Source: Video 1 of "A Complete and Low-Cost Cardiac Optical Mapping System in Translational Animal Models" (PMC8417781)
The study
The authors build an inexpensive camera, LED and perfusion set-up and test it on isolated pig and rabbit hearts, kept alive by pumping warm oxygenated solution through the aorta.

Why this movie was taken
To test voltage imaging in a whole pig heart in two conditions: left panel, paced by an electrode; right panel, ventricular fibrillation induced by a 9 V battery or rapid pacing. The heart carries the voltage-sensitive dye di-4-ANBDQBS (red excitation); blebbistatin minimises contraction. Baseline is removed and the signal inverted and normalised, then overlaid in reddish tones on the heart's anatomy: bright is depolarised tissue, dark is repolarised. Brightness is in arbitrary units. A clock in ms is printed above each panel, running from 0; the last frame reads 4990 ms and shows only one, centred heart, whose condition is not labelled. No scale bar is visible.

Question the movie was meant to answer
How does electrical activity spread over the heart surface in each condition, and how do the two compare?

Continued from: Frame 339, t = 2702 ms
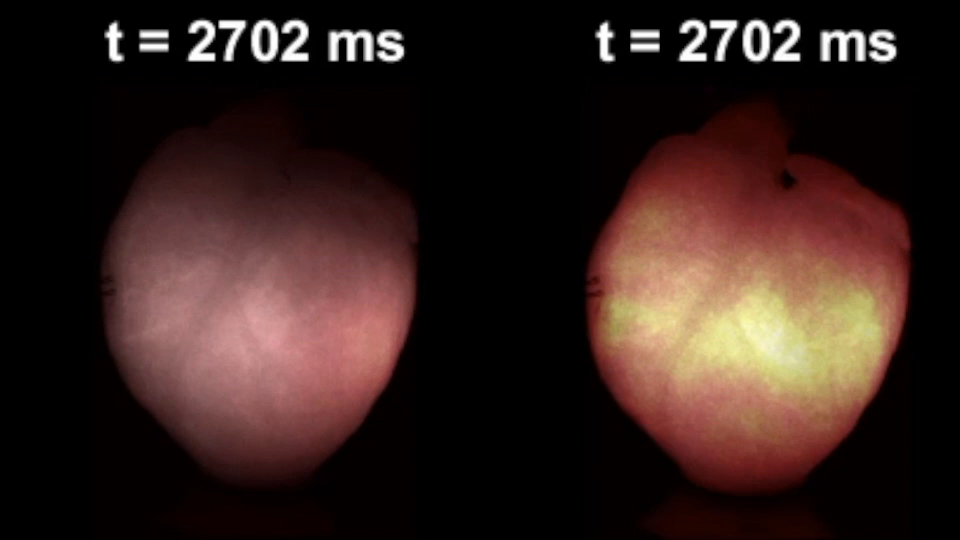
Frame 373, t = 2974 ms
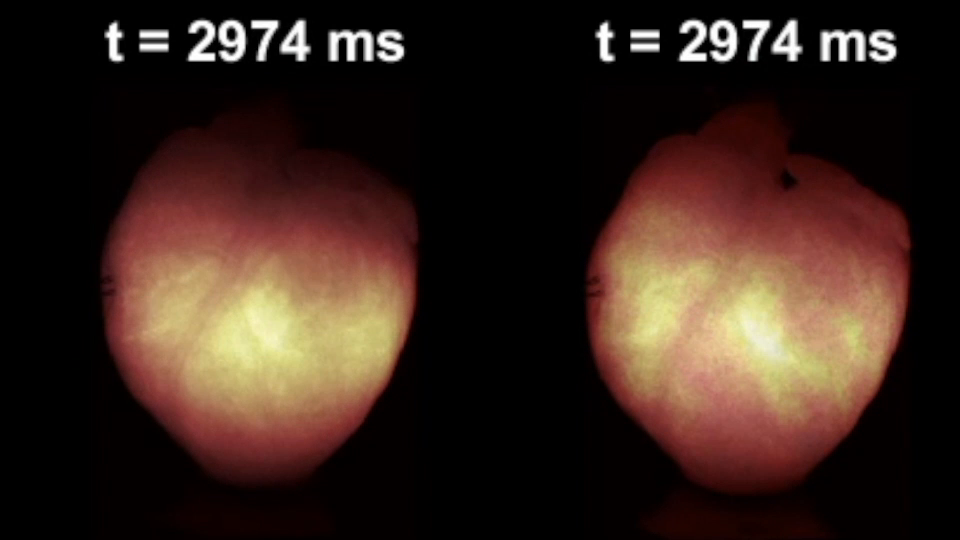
The paced heart rests fully through 2782 ms and is captured an eighth time, on a cycle very close to 400 ms. At 2846 ms the wave has depolarised all but the far edge, which was already depolarised at this phase in the first beats, so activation now runs some 5–10 ms later. The delay from electrode side to far side is still only 15–20 ms, so capture is slipping slightly while sodium-driven conduction is not clearly slowed. The last strip has joined by 2878 ms, and the sheet then dims slightly and evenly to 2974 ms, as plateau currents stay nearly balanced.

In fibrillation, the baseward travel on the electrode side is largely lost: basal, electrode-level and lower muscle fire almost together at 2750 ms, and again around 2846–2862 ms. The far side still shifts outward, from inside the margin at 2846 ms to its edge at 2862–2878 ms. The partly repolarised centre at 2846 ms recurs at 2926 ms, 80 ms later. By then less depolarised muscle separates a basal patch from activity beside the electrode, but the gap fills within 16 ms, so two fronts probably converge there rather than meeting lasting block.

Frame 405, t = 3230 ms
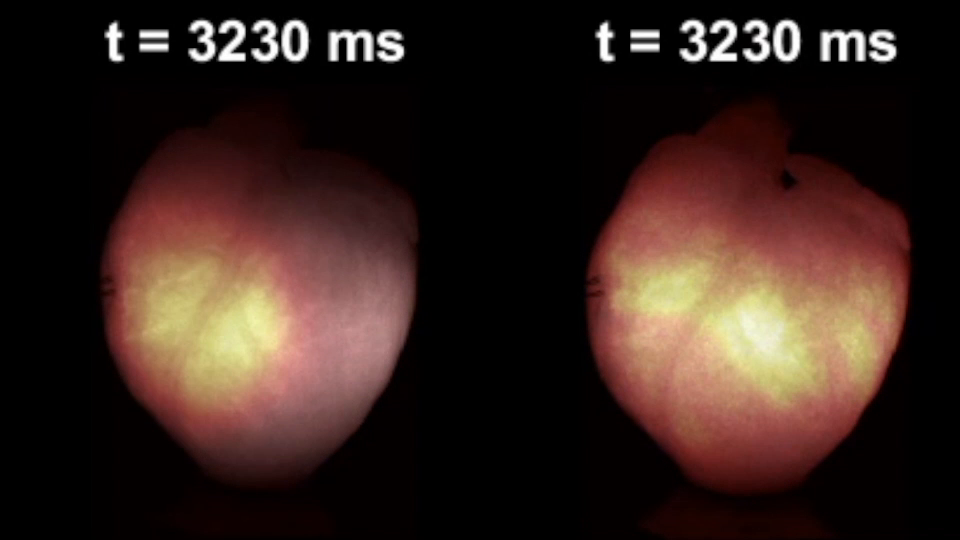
The paced heart ends its eighth action potential and is captured a ninth time, still about every 400 ms. The plateau holds at 3006 ms, electrode-side muscle has recovered by 3070 ms, and the far margin keeps only a trace at 3102 ms. After full rest, a faint patch depolarises beside the electrode at 3198 ms, and 32 ms later the front has passed mid-ventricle, as sodium current recruits fully excitable neighbours.

Fibrillating waves on the electrode side now travel toward the apex, the reverse of the baseward order at 2430–2654 ms. Depolarisation begins near the base at 3102–3118 ms, lies at the electrode level by 3134 ms, and has moved into lower muscle by 3166–3198 ms. A new basal patch forms while the first wave is still low, then reaches the electrode level at 3230 ms, a repeat of about 96 ms. Two successive waves therefore share this strip, with partly repolarised muscle between them. The centre is depolarised at 3134 ms, dim at 3198 ms and active again at 3230 ms. What launches each basal wave remains unseen.

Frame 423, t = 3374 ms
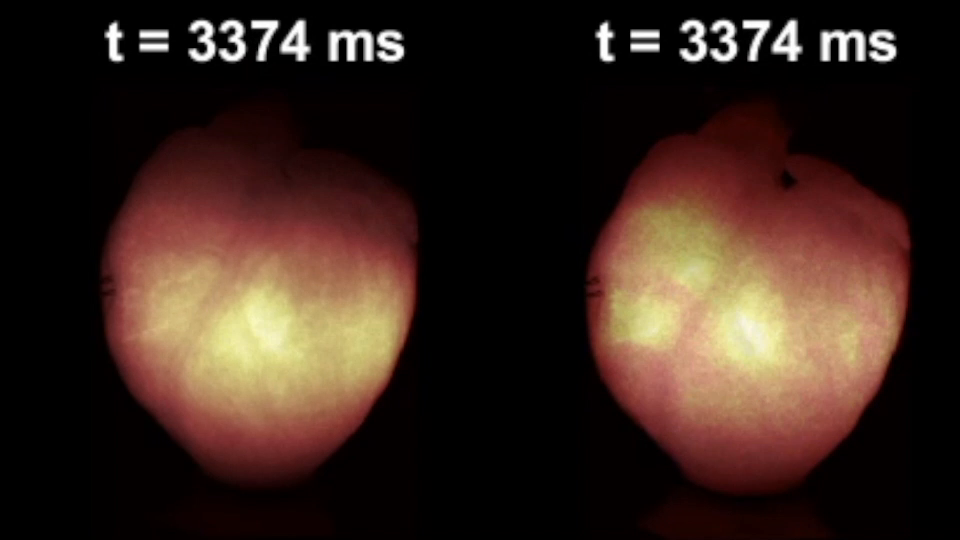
The paced heart completes its ninth capture and settles into the plateau. The front was only past mid-ventricle at 3230 ms, yet by 3262 ms the far margin is fully depolarised, after which the sheet fades only slightly over the next 112 ms. That contrast separates fast sodium-driven recruitment from the slow drift of nearly balanced calcium and potassium currents.

In fibrillation, the local cycle is tight again: the 3278 ms pattern returns at 3358 ms and the 3294 ms pattern at 3374 ms. The centre is partly repolarised at the first of each pair and depolarised 16 ms later, so it is probably swept by a wave each time soon after recovering. Electrode-side muscle carries two active patches, one low and one basal, because waves keep following each other toward the apex: the electrode-level band of 3230 ms sits lower by 3262–3278 ms, just as a fresh basal patch appears, and the pair is back at 3374 ms. At 3294 and 3374 ms the basal patch also reaches toward the centre, so each wave probably spreads across the groove as well as down the margin.

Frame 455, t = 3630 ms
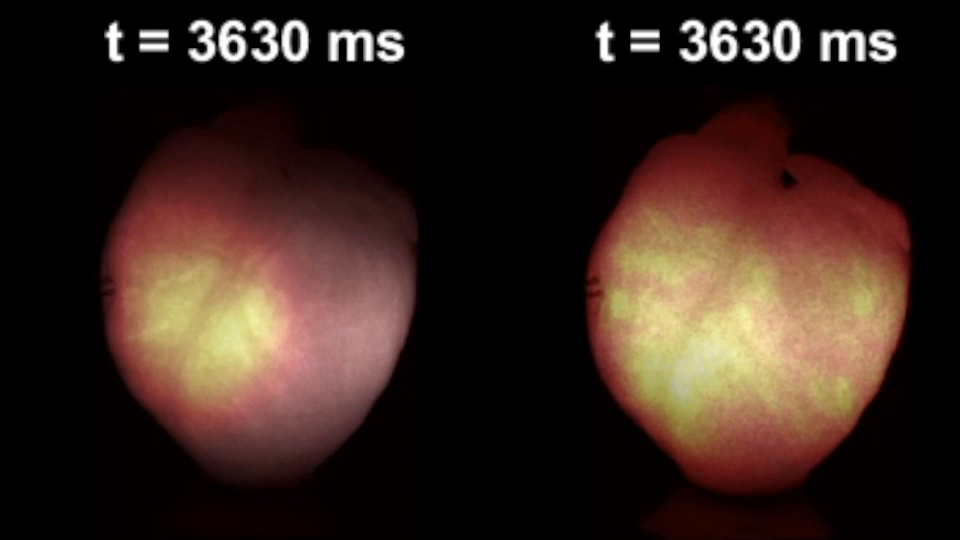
The paced heart ends its ninth action potential and is captured a tenth time, with 3630 ms matching 3230 ms. Electrode-side muscle has lost most of its depolarisation by 3454 ms, and only the far margin keeps a trace at 3502 ms. The sheet rests through 3582 ms, so sodium channels have probably regained availability before the new front passes mid-ventricle.

The fibrillating heart holds one pattern for about two cycles: electrode-side muscle and a band from centre to far side are active at 3422, 3502 and 3582 ms. After the first far-side surge, activity passes to the centre by 3454 ms and to muscle between centre and electrode side by 3470 ms, so the wave also moves inward rather than only outward. The far basal strip is depolarised from about 3406 to 3454 ms but not with the next surge at 3502 ms; it has discharged only every 460–690 ms, perhaps as atrial appendage or as muscle the waves seldom enter. By 3550 ms the far side has broken into two small patches, and these recur at 3630 ms as the strongest activity shifts to lower electrode-side muscle. Fragmented waves or breakthrough from deeper layers could explain this.

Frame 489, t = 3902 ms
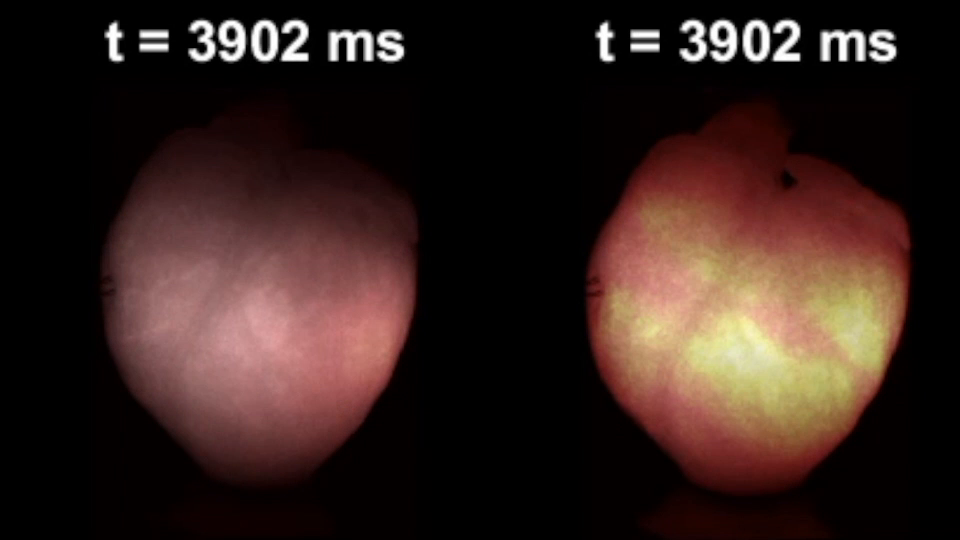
The paced heart completes its tenth action potential, with 3902 ms matching 3502 ms, so there is still no sign of alternation. The far margin is depolarised by 3678 ms and the plateau wanes slowly to 3806 ms. Electrode-side muscle is then clearly recovering by 3854 ms while the far half stays depolarised, and 48 ms later only a far-marginal trace remains, probably as potassium efflux overtakes the failing calcium current.

In fibrillation, a circuit turns anticlockwise, as viewed, around the lower mid-ventricle. Activity lies at the centre and far side at 3678 ms, lower toward the electrode side by 3710 ms, and in an arc across the lower mid-ventricle to the far margin by 3726 ms; it is back at the centre by 3758 ms. The same arc returns at 3806 ms and the electrode-ward stage again at 3870–3886 ms, so a wave re-enters this region about every 80–95 ms, at least at the surface. Electrode-side muscle takes part by conducting toward the apex: it is active above and beside the electrode at 3838–3854 ms and lower at 3870–3886 ms. By 3902 ms it has largely repolarised while the lower mid-ventricle fires.

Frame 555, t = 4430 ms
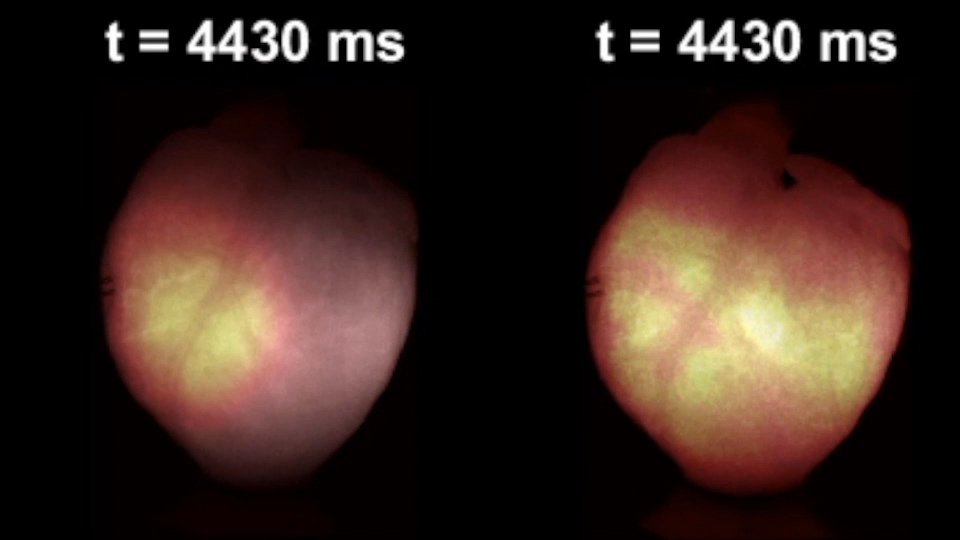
The paced heart is captured an eleventh and a twelfth time, and 4430 ms matches 4030 ms. Each front is now less advanced than at the same phase early on, about 10–15 ms behind 430 ms, although it still crosses the surface in a similar time. The far margin is depolarised by 4078 ms and the plateau holds to 4190 ms. Electrode-side muscle is near rest at 4286 ms, when the far margin is still depolarised. The whole sheet rests at 4334 and 4382 ms, so the next wave again meets excitable muscle.

In fibrillation, the two sides alternate. Muscle beside the electrode is strongly active at 4030, 4126 and 4206–4222 ms, then at 4286 and 4382 ms; in between, a basal patch appears first (4078, 4174, 4270 and 4366 ms) and leads the electrode level by 16–48 ms, so waves run toward the apex. On the far side, activity starts at the margin at 4126–4142 ms, lies further inside by 4158–4174 ms and reaches the centre by 4190 ms, an inward course that recurs at 4222–4270 ms. The repeats are near 80–96 ms. One re-entrant source could drive both sides, but the link between them is not visible.

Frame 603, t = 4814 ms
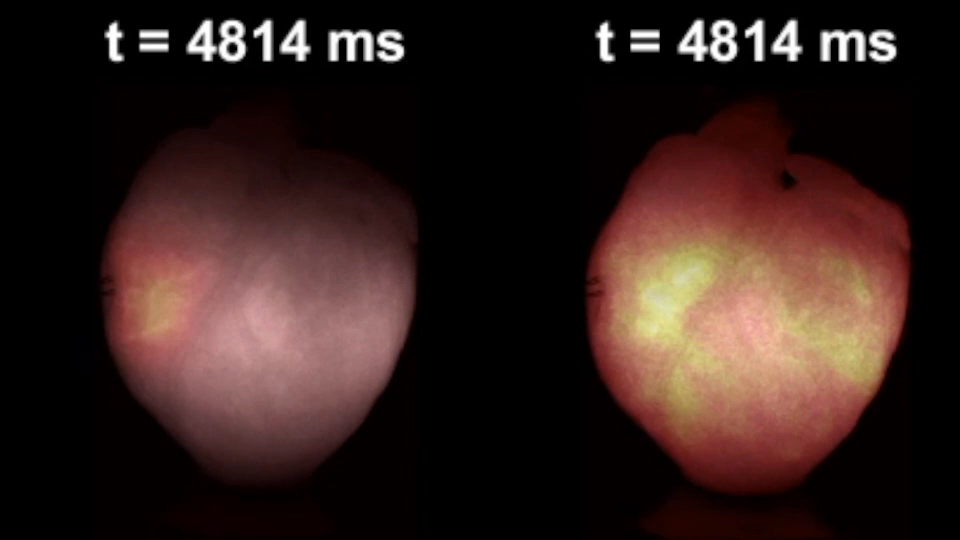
The paced heart completes its twelfth action potential and is captured a thirteenth time. The far margin is depolarised by 4494 ms, and the plateau fades only slightly by 4622 ms. Potassium efflux then probably dominates: at 4686 ms electrode-side muscle is near rest while the far margin remains depolarised, exactly as at 4286 ms. After uniform rest to 4798 ms, only a patch beside the electrode is depolarised at 4814 ms, whereas at 414 ms the wave had already reached the groove. Capture therefore comes about 15 ms later than at the start, a slip of roughly 1 ms per cycle, while recovery times have barely moved.

In fibrillation, the electrode side and far margin are active around a partly repolarised centre at 4558 ms. The far margin fires about every 80 ms (4478, 4558, 4638 and 4718 ms), and the centre follows some 32 ms later (4510, 4590 and 4670 ms), so activity moves inward. Around the lower mid-ventricle it also turns clockwise, as viewed, for about two cycles to 4620 ms, which suggests brief re-entry. Electrode-side muscle beats less regularly (4462, 4542, 4654 and 4734 ms), so its phase drifts against the centre, probably as conduction into it varies.

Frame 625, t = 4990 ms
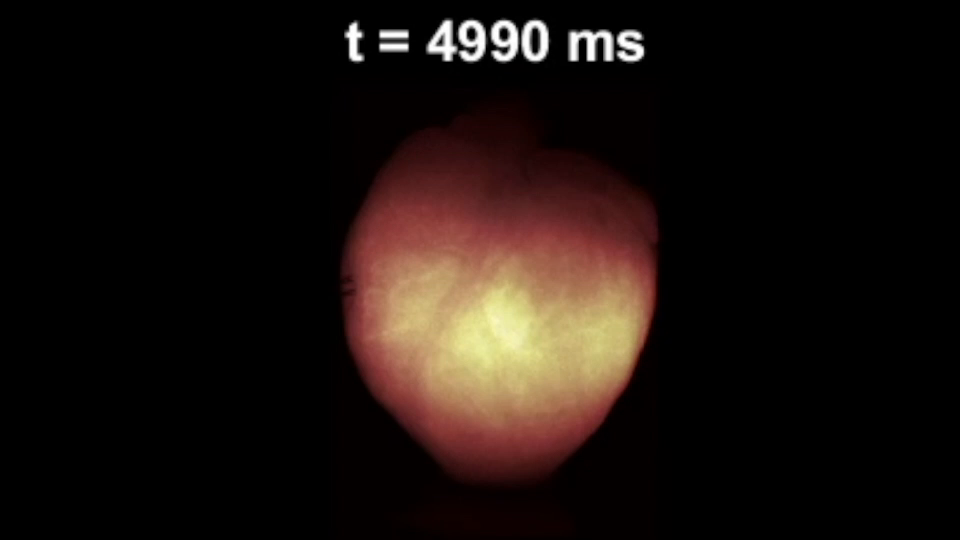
The paced heart completes its thirteenth activation and settles into the plateau. A front that was only a patch beside the electrode at 4814 ms has crossed the groove and mid-ventricle by 4846 ms, and the far margin is depolarised by 4862 ms. Slow, even dimming follows. The single heart at 4990 ms is unlabelled, but its outline and near-uniform plateau match the paced heart at 190 ms, twelve 400 ms cycles earlier, so it is probably the same preparation.

Fibrillation persists to its last view at 4974 ms. Its 4814 ms pattern, with a repolarised centre, largely returns at 4894 ms, and the active centre and lower muscle of 4846 ms at 4926 ms, again favouring 80 ms. Basal activity follows the electrode-side patch by about 16–32 ms each time, so travel there may briefly be baseward again. By 4958 ms most of the surface is depolarised together, and 16 ms later the electrode side and centre have repolarised while the far side stays active. One source thus organises the paced sheet, whereas short-cycle waves sustain fibrillation, some of them circling a point for several turns before shifting.

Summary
Pig ventricular myocytes form a gap-junction-coupled sheet: sodium current in one cell recruits its neighbours, calcium current probably sustains the plateau and potassium current ends it. In the paced heart, a patch beside the electrode is depolarised at 0 ms, the wave passes mid-ventricle by 30 ms and the far margin is depolarised by 46 ms. The delay from electrode side to far side is only about 15–20 ms. The surface holds a plateau, recovers from the electrode side between about 268 and 310 ms, then rests until the next capture. This repeats for thirteen activations without a dropped beat. The cycle is very close to 400 ms, although capture slips about 15 ms later over the recording while recovery times barely move.

The fibrillating ventricles never share such a rest. Muscle is re-excited about every 77 ms in the lower mid-ventricle and toward the apex but only about every 105 ms low on the electrode side, and patterns resemble themselves for one or two cycles before shifting. Within this, complete circuits appear: clockwise, as viewed, in the lower mid-ventricle (about 200–460 ms), anticlockwise beside the electrode (1200–1620 ms), and anticlockwise in the lower mid-ventricle (about 3600–3950 ms), each turning about every 80 ms. Activity persists to 4974 ms, the last fibrillation view. Short refractory periods probably make room for these circuits. Blebbistatin slows fibrillation in rabbit hearts (PMC7264405), so the rate here may be lower than in beating muscle.

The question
The movie largely answers how activity spreads. Paced: one wave leaves the electrode side (0, 30 and 46 ms; again 4814–4862 ms), and recovery follows the same order (270–318 ms; 1054–1102 ms). The plateaus at 2158 and 3374 ms look alike. Fibrillation: several depolarised regions coexist beside recovered muscle (190, 2158 and 3374 ms), re-fire about four to five times faster than paced beats, and at times circle a point, as surface re-entry predicts. Such circuits are not continuous: none could be followed at 2206–2670 ms, for example. One surface view cannot separate surface re-entry from a scroll wave or breakthrough from deeper muscle. Without a scale bar, conduction speed is unknown, and normalised brightness cannot compare voltage amplitudes.

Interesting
1. Paced recovery follows activation, leaving the far margin last (318, 1102 and 1502 ms). Durations are similar across most of the surface, about 250–265 ms, so later-activated muscle does not visibly shorten its action potential enough to synchronise recovery. Yet capture drifts later while recovery stays put, so duration may fall by some 10 ms. Confidence in the order is high, but low to moderate in the shortening. Recording the stimulus artefact and pacing from the opposite margin would test both.

2. Circuits turn for roughly two to seven cycles, and opposite ones sit side by side near 1430–1620 ms, as in figure-of-eight re-entry. Electrode-side travel is mostly toward the apex (3102–3374 and 3902–4430 ms) but reverses toward the base at 2430–2654 ms, so the source probably moves. Confidence is good that phase rotates, but low for what anchors it, and watching by eye favours the longest-lived rotations (PMC9486478). Panoramic cameras and transmural electrodes could find the missing parts.

3. A strip at the far basal edge discharges near 238, 894, 1358, 2030, 2718 and 3406 ms, far more slowly than the ventricle around it. It may be atrial appendage with its own rhythm, or basal muscle that fibrillation waves rarely enter. Confidence is low. An atrial electrogram recorded with the movie would decide.

